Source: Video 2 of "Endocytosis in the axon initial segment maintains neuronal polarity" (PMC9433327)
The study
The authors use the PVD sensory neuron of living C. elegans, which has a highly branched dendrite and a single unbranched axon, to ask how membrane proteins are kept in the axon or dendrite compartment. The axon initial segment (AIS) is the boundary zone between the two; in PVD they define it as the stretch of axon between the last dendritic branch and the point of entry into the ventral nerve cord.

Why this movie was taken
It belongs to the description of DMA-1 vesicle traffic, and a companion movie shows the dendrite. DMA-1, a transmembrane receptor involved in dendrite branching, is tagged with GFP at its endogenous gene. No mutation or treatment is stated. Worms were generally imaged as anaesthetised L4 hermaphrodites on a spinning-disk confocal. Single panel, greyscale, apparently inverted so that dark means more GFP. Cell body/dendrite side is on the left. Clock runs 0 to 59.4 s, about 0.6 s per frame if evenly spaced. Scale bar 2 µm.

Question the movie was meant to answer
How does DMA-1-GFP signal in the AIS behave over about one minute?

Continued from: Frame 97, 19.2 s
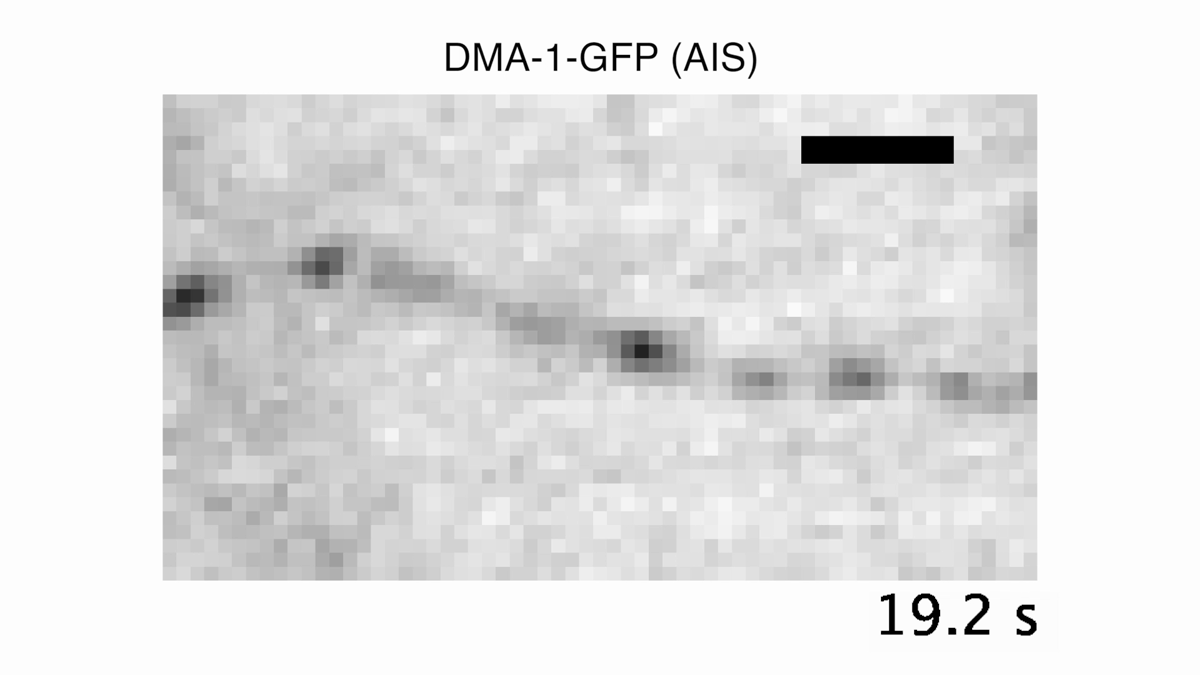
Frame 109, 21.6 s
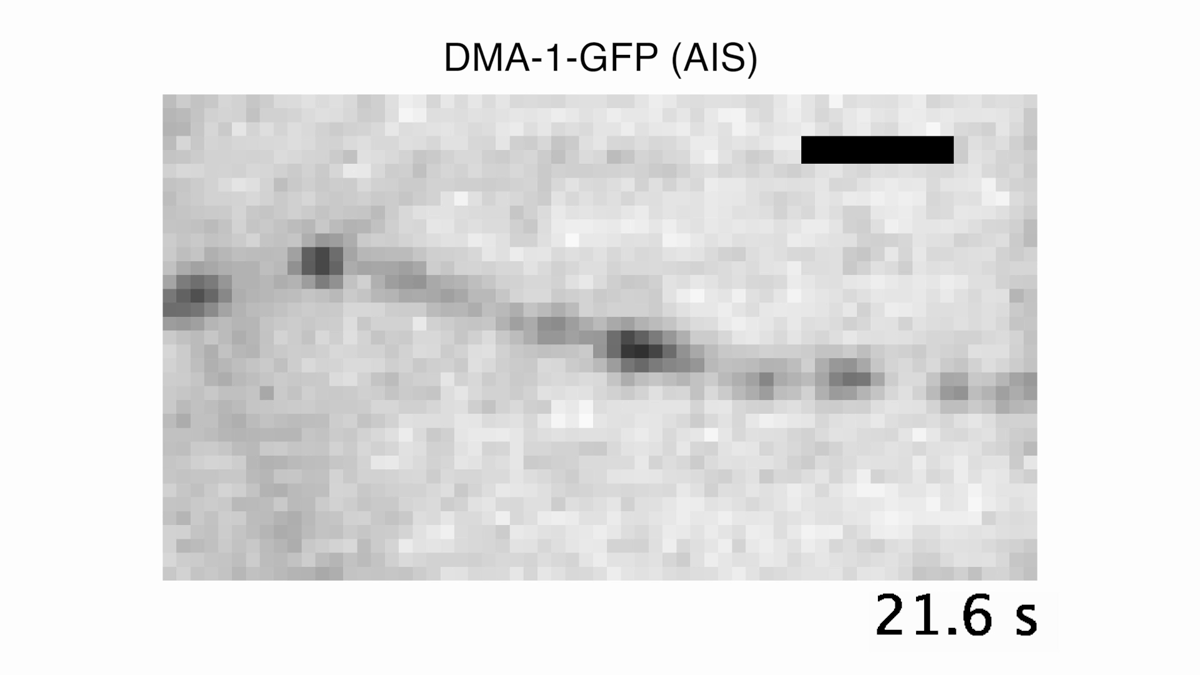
The AIS still holds its DMA-1 at the same sites through 21.6 s: the three strong puncta and the weaker distal spot stay within about one pixel (0.2 µm), and none makes a run. The second punctum strengthens at 21.0 s while the one nearest the cell body is weaker by 21.6 s, but no spot crosses between them, so receptor transfer is not shown.

The strongest punctum keeps its distal shoulder, still without detaching. Its persistence at one place fits a dim, unresolved neighbour or surface receptor better than a budding tubule. The faint receptor between the second and strongest puncta gaps at 20.4 s and is bridged again by 21.6 s, with no carrier followed through it.

This immobility could be specific to the AIS, or vesicle transport could be slow throughout this anaesthetised animal. The study's companion dendrite movie argues against a general stall, because DMA-1 vesicles there do run along the dendrite, one of them away from the cell body at roughly 1–2 µm/s. It may be a different animal, so slow transport in this particular neuron cannot be fully excluded.

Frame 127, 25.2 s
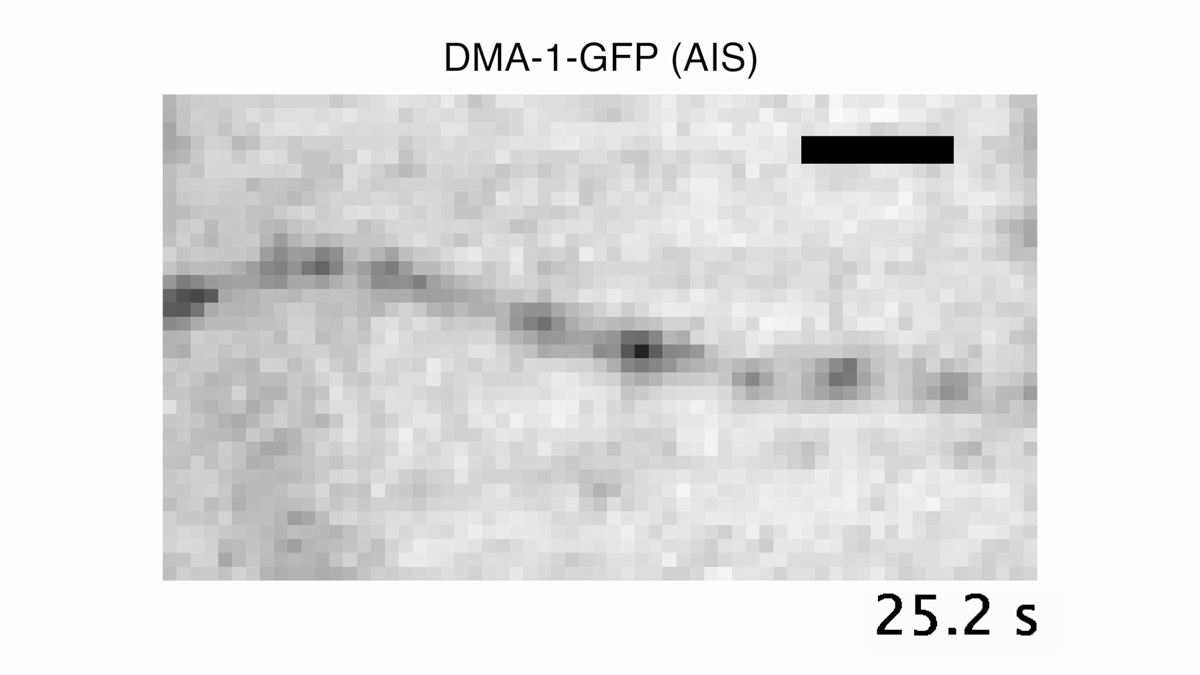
The AIS still holds most of its DMA-1 at fixed sites through 25.2 s, but the second punctum now shows the clearest hint yet of receptor redistributing. It weakens over about 3 s from 22.8 s while keeping its position, and widens slightly toward the cell body at 24.6 s. By 25.2 s a separate faint spot lies about 0.6 µm to that side, and a patch about 0.9 µm to the distal side is stronger.

A small carrier may have split off toward the cell body, as retrieval would require, since 0.6 µm in one frame is within motor speed. But the spot appears in only one frame, and this punctum has dimmed and recovered before, so noise, defocus or a dim neighbour remains possible. Continued travel toward the cell body would support a carrier.

The other two strong puncta and the weaker distal spot stay within about 0.2 µm, so nothing crosses the AIS.

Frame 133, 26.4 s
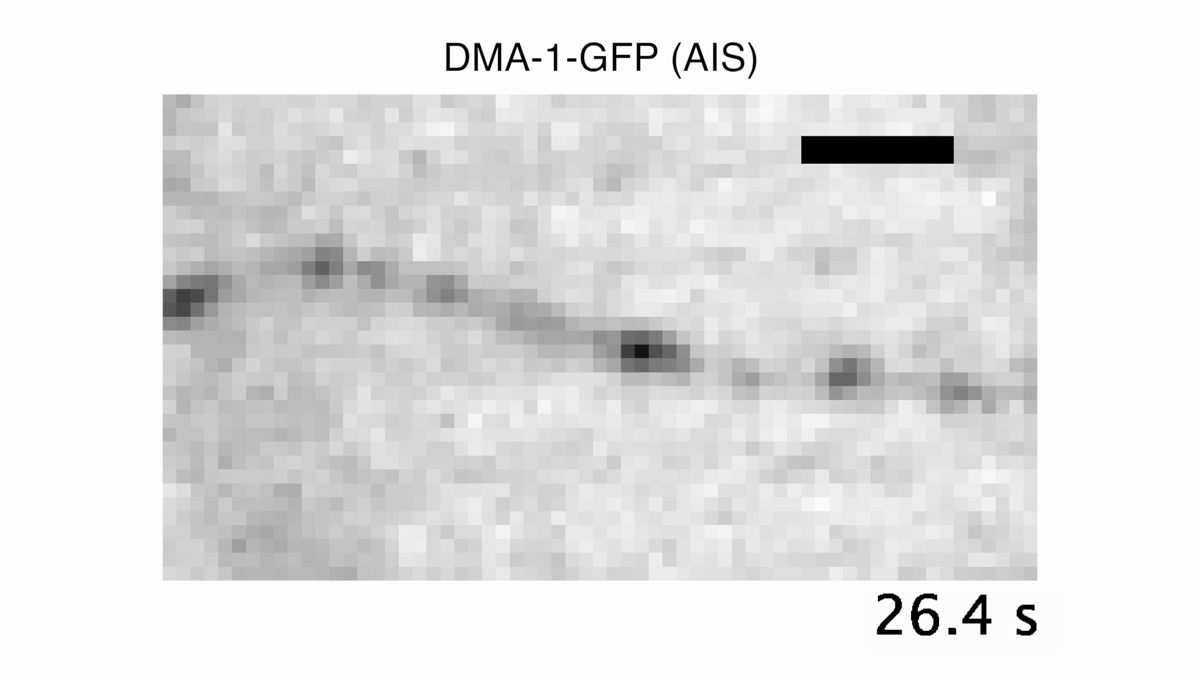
The possible retrieval carrier beside the second punctum is not borne out. The faint DMA-1 spot on its cell-body side has dissolved into haze by 25.8 s and is absent at 26.4 s, while the second punctum stays in place and becomes compact again. Noise now fits better, although a dim carrier joining the edge punctum unseen cannot be excluded, because the second punctum has regained only about two thirds of its starting strength.

The receptor patch just distal to the second punctum seems to separate into two dim spots, about 0.9 µm apart by 26.4 s. The distal one shifts roughly 0.3 µm away from the cell body over 1.2 s, below typical motor speed. This could be a small vesicle creeping along the shaft, or two held sites brightening in turn, since a patch has recurred here before; further advance would favour the vesicle.

The patch nearer the strongest punctum fades into the faint band. The strongest puncta and distal spot hold their sites, so the AIS still shows no through traffic.

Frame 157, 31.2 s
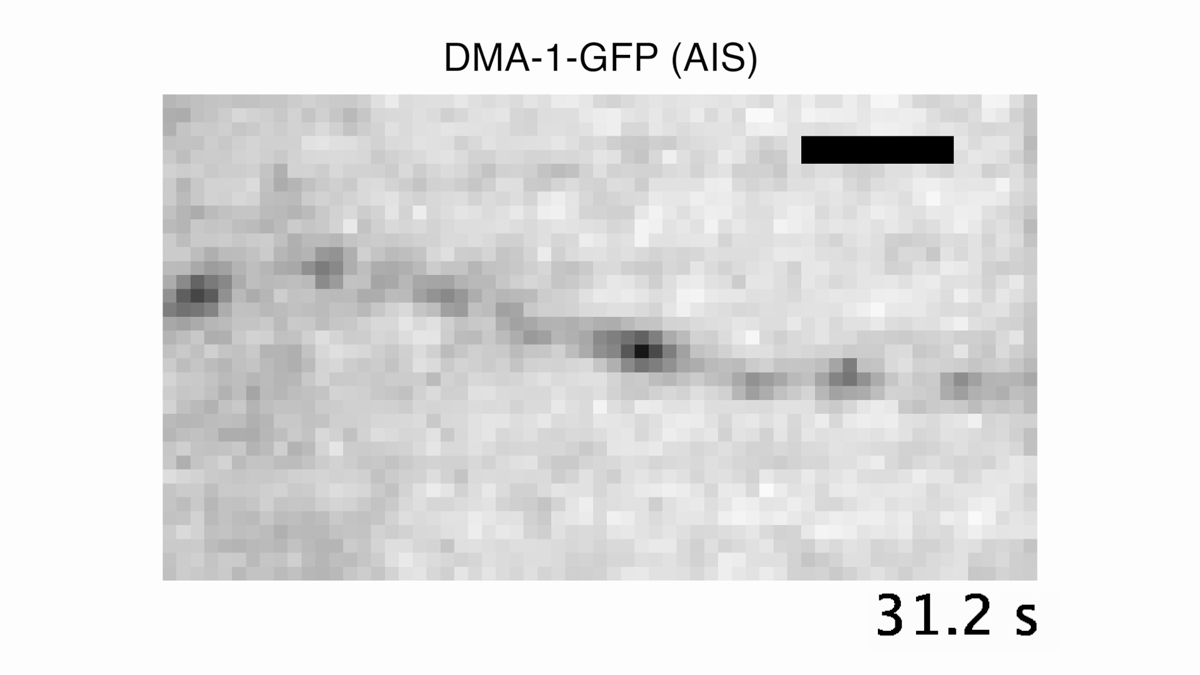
The AIS continues to hold DMA-1 in place, and the possible creeping vesicle is not borne out. The dim receptor spot about 1.6 µm beyond the second punctum advances no further: it blurs into a short band at 27.6–29.4 s, then re-forms by 30.0–31.2 s within about 0.2 µm of where it was at 26.4 s. A weakly held cluster or vesicle, seen against faint surface receptor, fits better than slow transport.

The second punctum now shows a lasting loss. It keeps weakening without moving and by 31.2 s carries only about half its starting receptor signal, while the strongest keeps more than four fifths and the edge punctum nearly all. Uniform bleaching would dim all sites alike, so receptor may leave this site in small unresolved amounts, or bleached receptor may be replaced there more slowly. No spot moves away, so retrieval is not shown.

The three strong puncta and the distal spot have now kept their sites for 31 s. In cultured cells, canonical clathrin pits last about a minute [PMC2731173]. Ordinary pits of mixed ages would therefore probably have begun to vanish by now, so longer-lived tethered endosomes or stable surface clusters gain some support.

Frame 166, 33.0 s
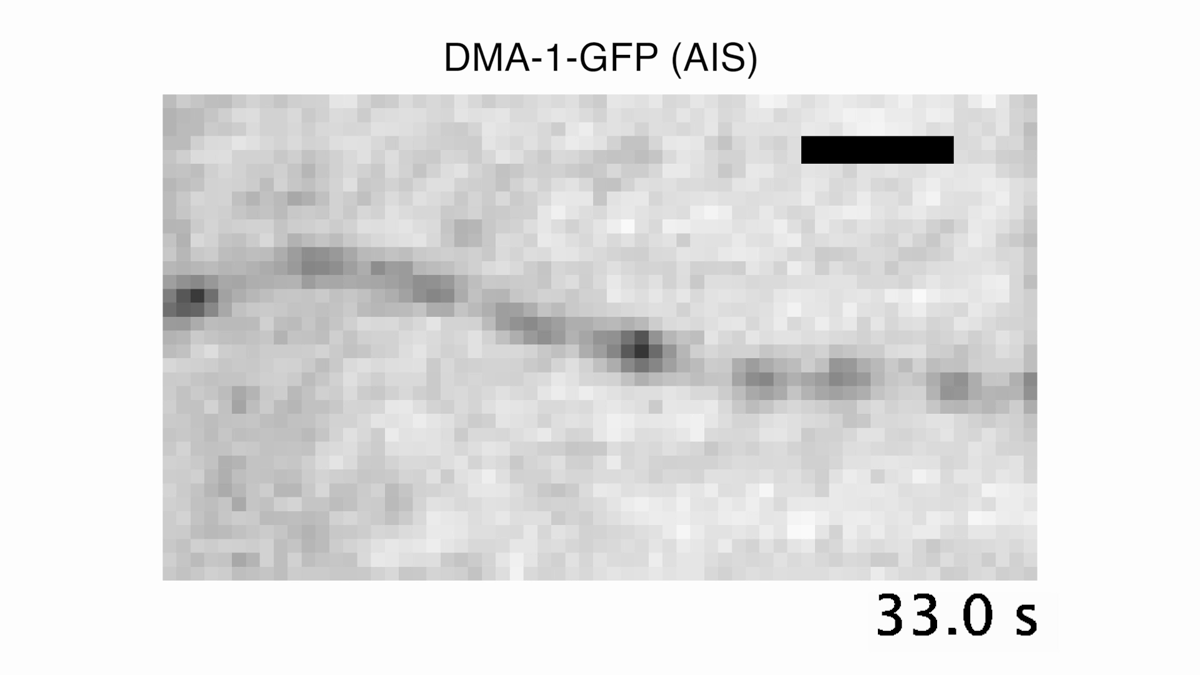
The AIS still holds its DMA-1 at fixed sites through 33.0 s: the three strong puncta and the weaker distal spot stay within about one pixel (0.2 µm), with no run in either direction. The second punctum looks more compact at 32.4 s and then spreads along the axon at 33.0 s, without a spot separating from it. Even at its sharpest it carries only a little over half its starting signal, so the brief rebound does not undo the loss of receptor signal from that site.

The long-recurring dim patch on the cell-body side of the strongest punctum stands out better from 31.8 s, while the patch nearer the second punctum blurs and re-forms at 33.0 s within about 0.2 µm of its earlier place. Both fit weakly held receptor that rises and falls in detectability, through noise or local exchange.

The distal spot broadens as its neighbour strengthens, but nothing crosses between them. Signal appearing at the distal edge of view is too brief to show an incoming carrier.

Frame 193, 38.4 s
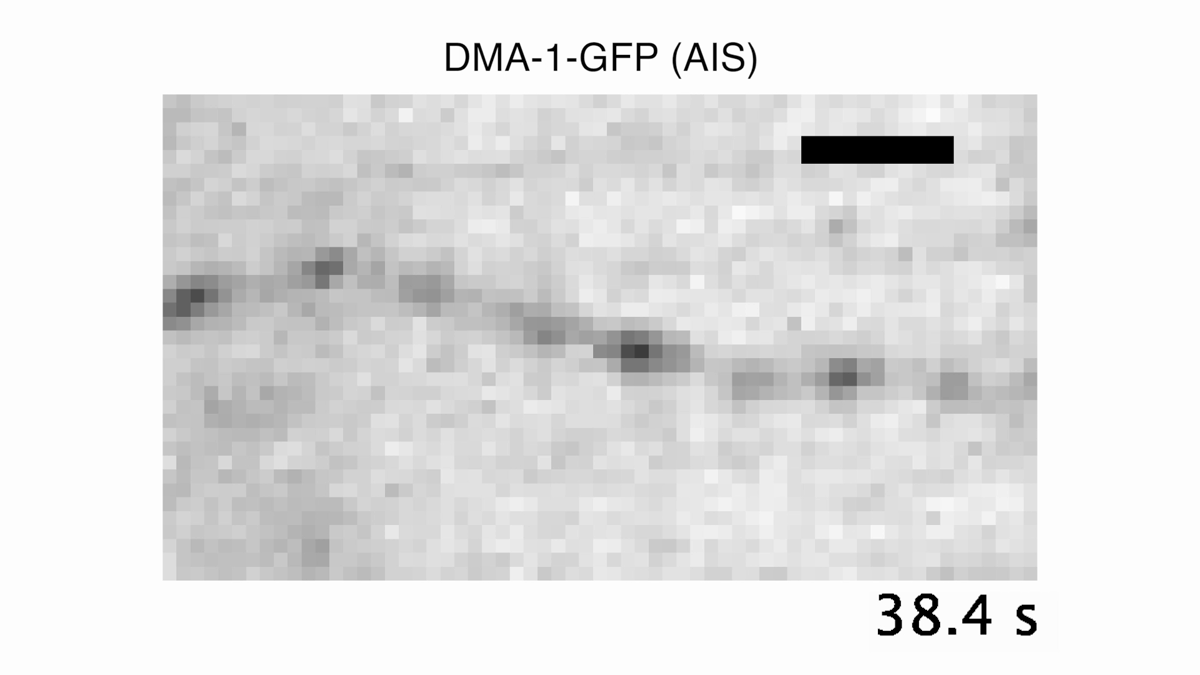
The AIS continues to hold DMA-1 at fixed sites: through 38.4 s the three strong puncta and the weaker distal spot stay within about one pixel (0.2 µm), and none makes a run. The second punctum sharpens at 34.8 s, weakens by 36.6 s and is compact again at 38.4 s, all at the same place and around half its original strength. The decline has levelled off, which suggests that a receptor-bearing structure persists there after losing part of its signal; the short swings are probably noise or perhaps local exchange.

Just beyond it, a tiny receptor spot about 0.8 µm away shows at 34.8 s, is lost in the band at 35.4 s and reappears nearby at 36.6 s. With no continuous track, this does not show a carrier leaving.

The distal spot regains a compact form from 33.6 s while its neighbour on the cell-body side dims, but nothing crosses between them. The signal at the distal edge of view does not advance inward, so the possible incoming carrier is not borne out.

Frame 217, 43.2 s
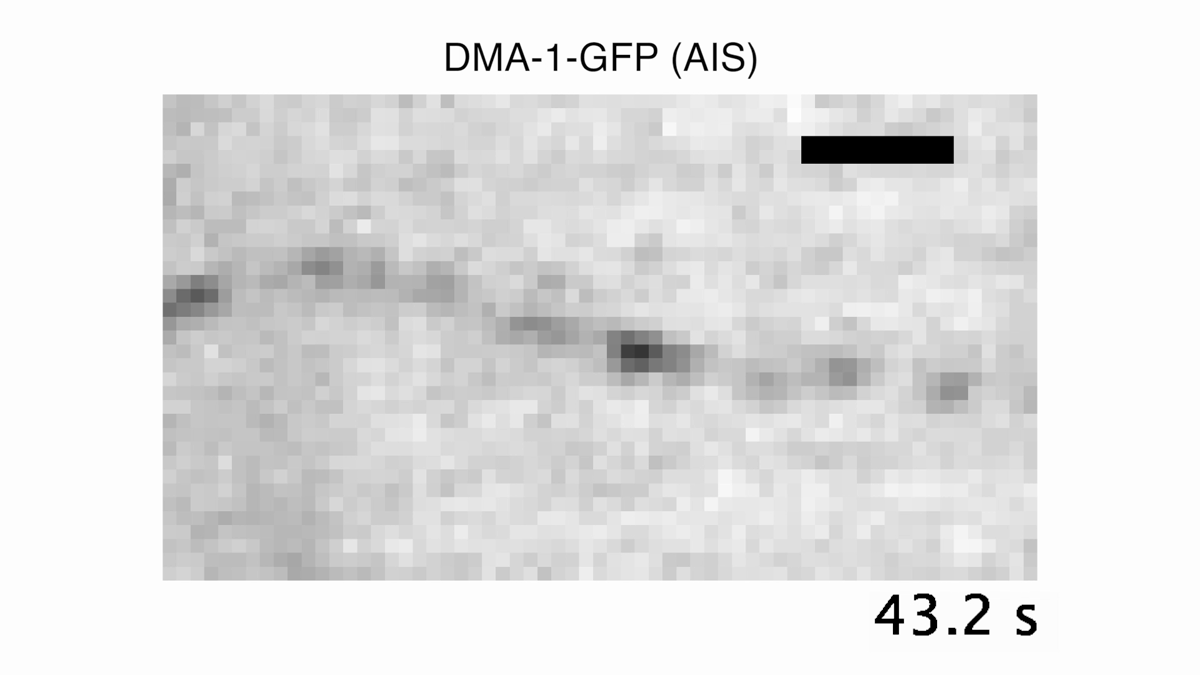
The AIS keeps its DMA-1 at fixed sites through 43.2 s, with no punctum making a run, but three of those sites become less distinct. From 39.6 s the second punctum spreads into a weak band reaching toward the strongest one, and by 43.2 s only a faint spot has returned at its old position. The weaker distal spot also dims at 39.6 s and stays weaker. The edge punctum, steady for 40 s, loses about a fifth of its signal at 41.4 s and only partly regains it by 43.2 s. Receptor could be dispersing from clusters into the surrounding membrane, but no carrier leaves any of these sites. Uniform bleaching fits poorly, because the losses come at different times and the strongest punctum changes little.

A receptor patch about 1.4 µm beyond the distal spot stands out better at 43.2 s. It was already there at 38.4 s and nothing crosses the gap to it, so it is probably another held site rather than the destination of receptor lost from its neighbour.

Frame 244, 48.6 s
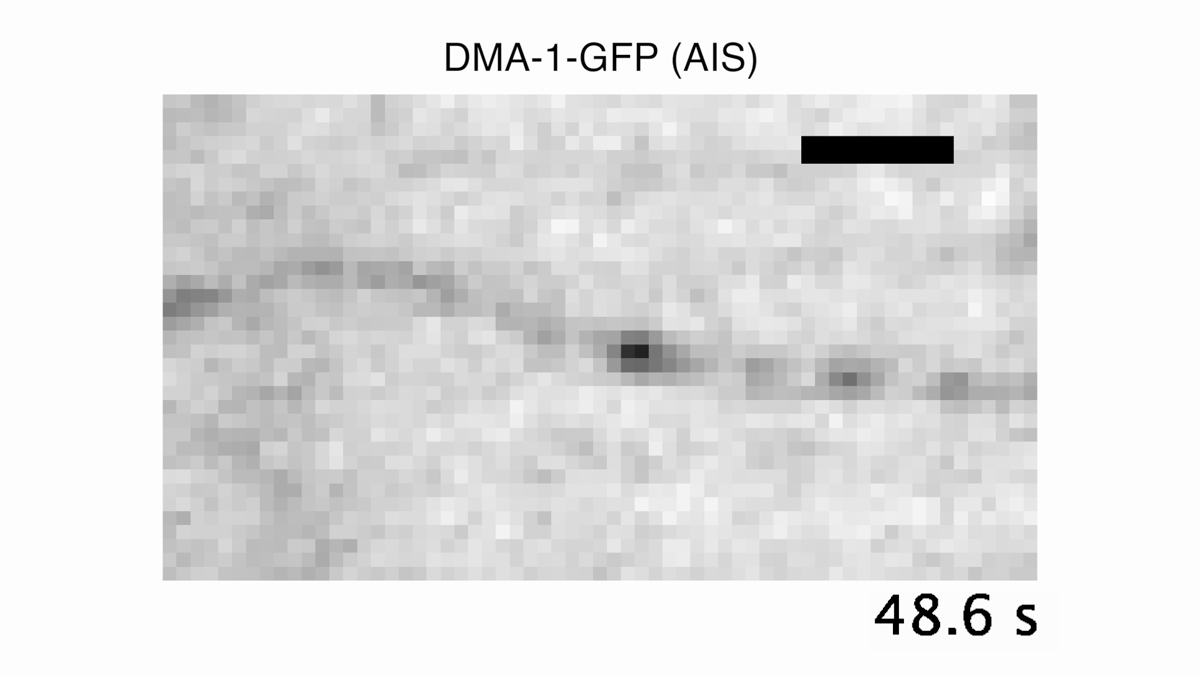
The AIS still holds its DMA-1 at fixed sites through 48.6 s, and complete dispersal of the second punctum is not borne out. It regains a compact form at the same place by 45.0–45.6 s and is still distinct at 47.4 s, though at only about half its starting strength. The distal spot is compact at 48.6 s but also remains well below its early level. Structures therefore persist at both sites while carrying less receptor signal than at first.

At 48.6 s the edge and second puncta weaken together while the strongest stays sharp and the distal spot does not weaken. For the second punctum this is one weak frame, which noise or a small local tilt could explain; for the edge punctum it continues a loss that began at about 41 s.

Faint receptor now extends from the farthest patch to the distal edge of view, but no spot advances along it. It is probably low-level surface receptor or unresolved vesicles, not evidence of a carrier entering or leaving.

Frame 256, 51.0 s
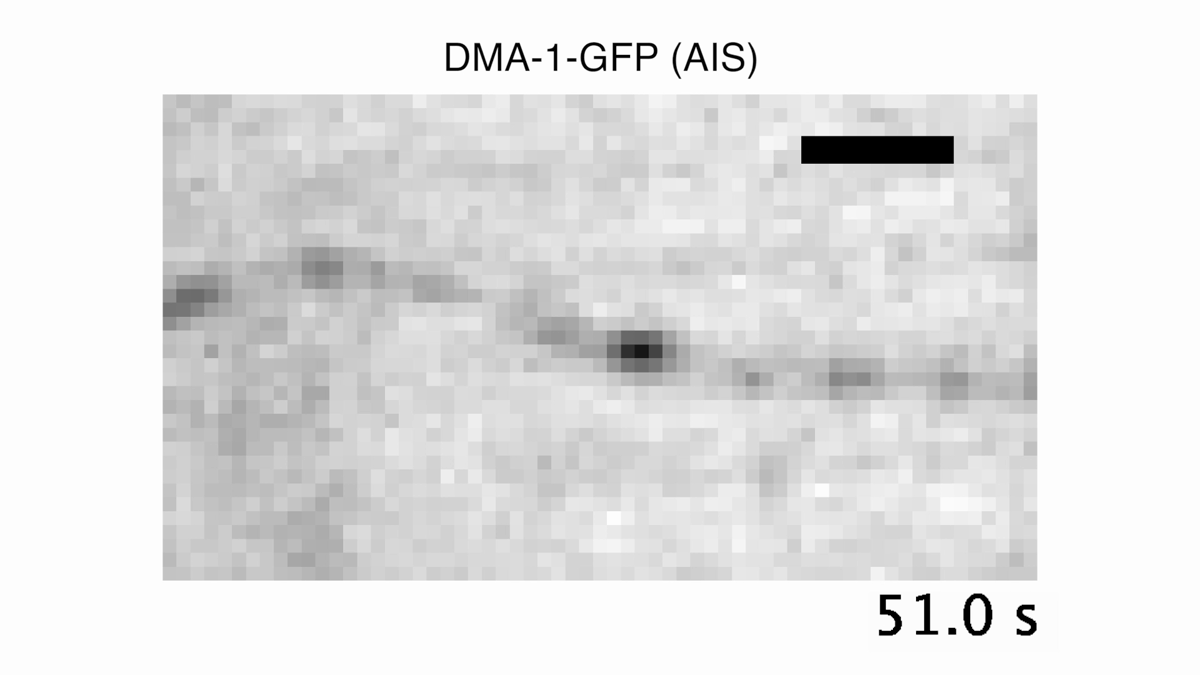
The AIS still holds its DMA-1 at fixed sites through 51.0 s. The second punctum is compact again at its old position by 49.2 s, so its joint weakening with the edge punctum was a brief dip, not receptor loss within that second. The edge punctum is distinct by 49.8 s but stays at about seven tenths of its early strength, so part of its loss has lasted. The strongest punctum and distal spot dip at 49.2 s, by no more than two or three times the frame-to-frame noise, and then recover without moving.

The faint receptor between the second and strongest puncta is almost continuous at 50.4 s and gapped at 51.0 s, while the long-recurring patch about 1.1 µm before the strongest punctum stands out again. No spot travels across that gap, so this is probably locally held receptor in a weak, fluctuating background rather than a carrier.

